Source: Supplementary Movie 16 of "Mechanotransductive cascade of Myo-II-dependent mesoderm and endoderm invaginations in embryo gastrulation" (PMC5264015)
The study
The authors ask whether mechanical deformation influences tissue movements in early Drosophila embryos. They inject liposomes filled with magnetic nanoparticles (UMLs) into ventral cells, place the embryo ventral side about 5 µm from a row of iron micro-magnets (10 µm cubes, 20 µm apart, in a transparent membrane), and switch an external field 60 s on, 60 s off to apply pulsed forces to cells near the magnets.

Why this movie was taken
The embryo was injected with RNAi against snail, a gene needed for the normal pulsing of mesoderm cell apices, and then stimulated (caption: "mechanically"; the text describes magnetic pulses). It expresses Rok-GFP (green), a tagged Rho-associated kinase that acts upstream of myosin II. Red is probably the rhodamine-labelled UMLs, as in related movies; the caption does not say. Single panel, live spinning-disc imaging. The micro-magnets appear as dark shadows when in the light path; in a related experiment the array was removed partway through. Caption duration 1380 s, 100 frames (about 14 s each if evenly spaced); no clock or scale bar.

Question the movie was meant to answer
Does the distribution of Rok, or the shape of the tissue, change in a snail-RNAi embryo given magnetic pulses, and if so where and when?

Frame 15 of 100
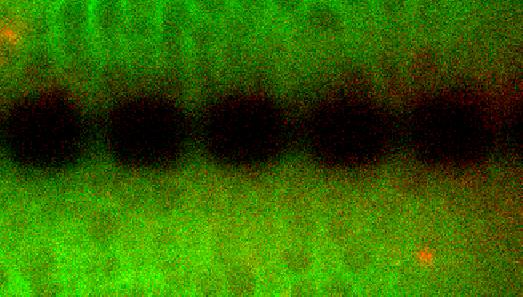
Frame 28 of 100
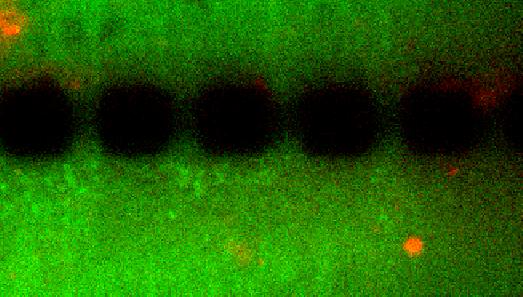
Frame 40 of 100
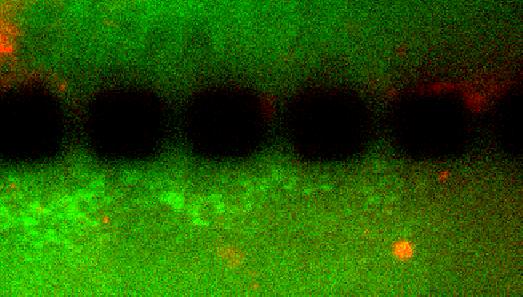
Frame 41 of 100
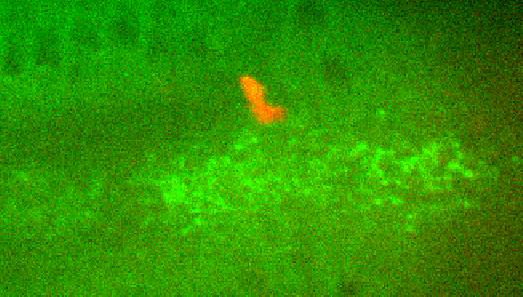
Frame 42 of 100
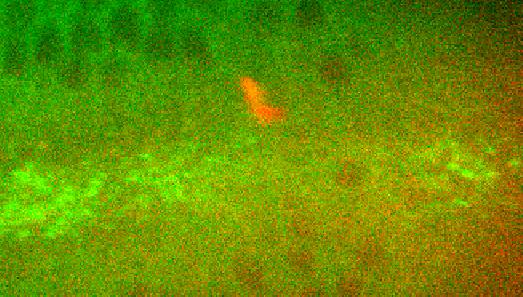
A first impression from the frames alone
Tissue jumps fall about four frames apart, close to one 60 s half-cycle of the field. Seen: the cluster pattern is nearly stable in frames 28-31, shifts at 32, swings back around 36, is replaced in 37-39 by grains on the opposite side of the row, and returns by 40, while the magnets barely move. Four frames at the nominal 14 s is about 56 s, close to the stated 60 s on/60 s off. Inference: these may be the field switching and rocking the embryo or the loaded tissue bodily, not repositioning by the operator. The force would then be largely shared by both flanks, with the Rok-rich tissue carried past the row and back. That would be a different mechanical stimulus from local stretching of cells at each magnet. It is only about two cycles, and there is no field marker.

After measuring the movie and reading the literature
Tissue jumps look like moving the embryo
The tissue beside the magnets does jump by a few micrometres, but in all seven jumps that could be measured on both sides of the magnet row it moved almost as one rigid piece, at irregular times, which fits someone moving the embryo under the microscope better than a pulsed field pulling on the cells.

The direct test, comparing the jumps with a field or stage log, cannot be run: neither is available. What follows rests on geometry and timing in one embryo.

The jumps are real. On the upper and lower flanks the tissue shifts by +23 and +22 px at frames 31-32, +11 and +14 px at 34-35, and -24 and -26 px at 35-36, while the magnet shadows move at most 1 px. That is roughly 2-8 um, because the paper's own scales disagree. Frames 37-39 show another position that could not be registered.

The four-frame rhythm is not supported. Sixteen of 100 frames are copies, three in or bordering this stretch. Counted in unique images, 10 large changes fall in two groups separated by 14 still intervals. At most 3-4 of the 10 coincide with a 60 s switching edge, whatever the phase and for image intervals of 10-16.4 s; random times do as well (p 0.67-0.99), whereas a synthetic 60 s record scores perfectly. If the field was pulsing during the silence, 2-4 edges passed without a step.

The geometry also argues against the field. The paper's simulated lateral force has opposite signs on the two sides of the row and is negligible along it. In 7 of 7 jumps measured, both flanks moved the same way by 12.5-39 px, with an opposed half-difference of only 0.5-1.5 px. One step also ran 42-45 px along the row. Against my reading: motion is not perfectly rigid, varying by up to about 7 px across the field, and size alone does not exclude magnetic pulling, since others moved a bead in this tissue by 2-8 um.

Among 3 distinct stimulated movies opened, one shows similar irregular bursts, then about 385 s of near-stillness with the array in place. Movie 3 has no step above 10 px in 99, though a small shift near 120 s there cannot be excluded.

The paper offers an ordinary cause. The embryo was mounted on a piezo to move it relative to the magnets, and tissue movements 'frequently obliged the operator to re-centre the image'. Suppl. Fig. 8, which shows this experiment, plots no jumps.

Repositioning is best supported, at about 85%; passive slip is the main rival, at about 10%. Who or what moved the embryo is inferred. The useful message is a caution: displacement in this movie needs correction for copied frames and whole-embryo moves.

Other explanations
(1) Field-driven rocking: about 4%. For: most steps are perpendicular to the row, the field direction, some reverse, and a small opposed component exists. Another group's magnetic steps moved a bead in this tissue 2-8 um, so size does not exclude it. Against: the simulated lateral force has opposite sign on the two sides of the row (Suppl. Fig. 2e), yet common motion dominates in 7 of 7; forces along the row are called negligible, yet one step is 42-45 px along it; 60 s edge test negative. Caveats: field state is unknown, and if it was off during the silence, that silence says nothing.
(2) Passive slip, drift or instability of the mount: about 10%. It would also be nearly rigid and irregular. Reversals and refocusing favour deliberate moves, but no measurement separates the two.
(3) Mesoderm folding flow as the jumps themselves: about 1%. The jumps are abrupt, reverse, and do not converge on the midline.
(4) Copying or display alone: <1%. Copies are real, but tissue moves while shadows stay.

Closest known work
PMC5264015 (source; opened): same recording, and it states operator re-centring and piezo positioning; it does not treat these jumps.
PMC6509404 (D'Angelo et al. 2019; passages opened): nearest independent result. Same: magnetic force steps of about 65 s on Drosophila blastoderm with micrometre displacement. Differs: one bead, known force record, local deformation field, not near-rigid motion of both flanks.
PMC10584372 and PMC3310051: seen only in search results, not opened.
Nothing new is left biologically; what remains is a caution about copied frames and embryo moves in this movie.

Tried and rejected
36->37 and 38->40: no displacement found by wide search, by matching frames 41-42, or by small red granules. Early search windows hit their bounds and were replaced. In a check the upper-flank 31->32 value (-1) locked to the magnet-shadow edge; checks give +23 to +24. Blocks at the shadow edge, image edge or with low contrast were left out. For 35->36 only 3 upper blocks passed. The first Movie 3 spectrum failed and was rerun. It did not single out 120 s, so it is not a positive control for pulsing; the controls I have are the visible jumps and the synthetic square wave. The arguments from force size and from 'exact returns' were dropped.

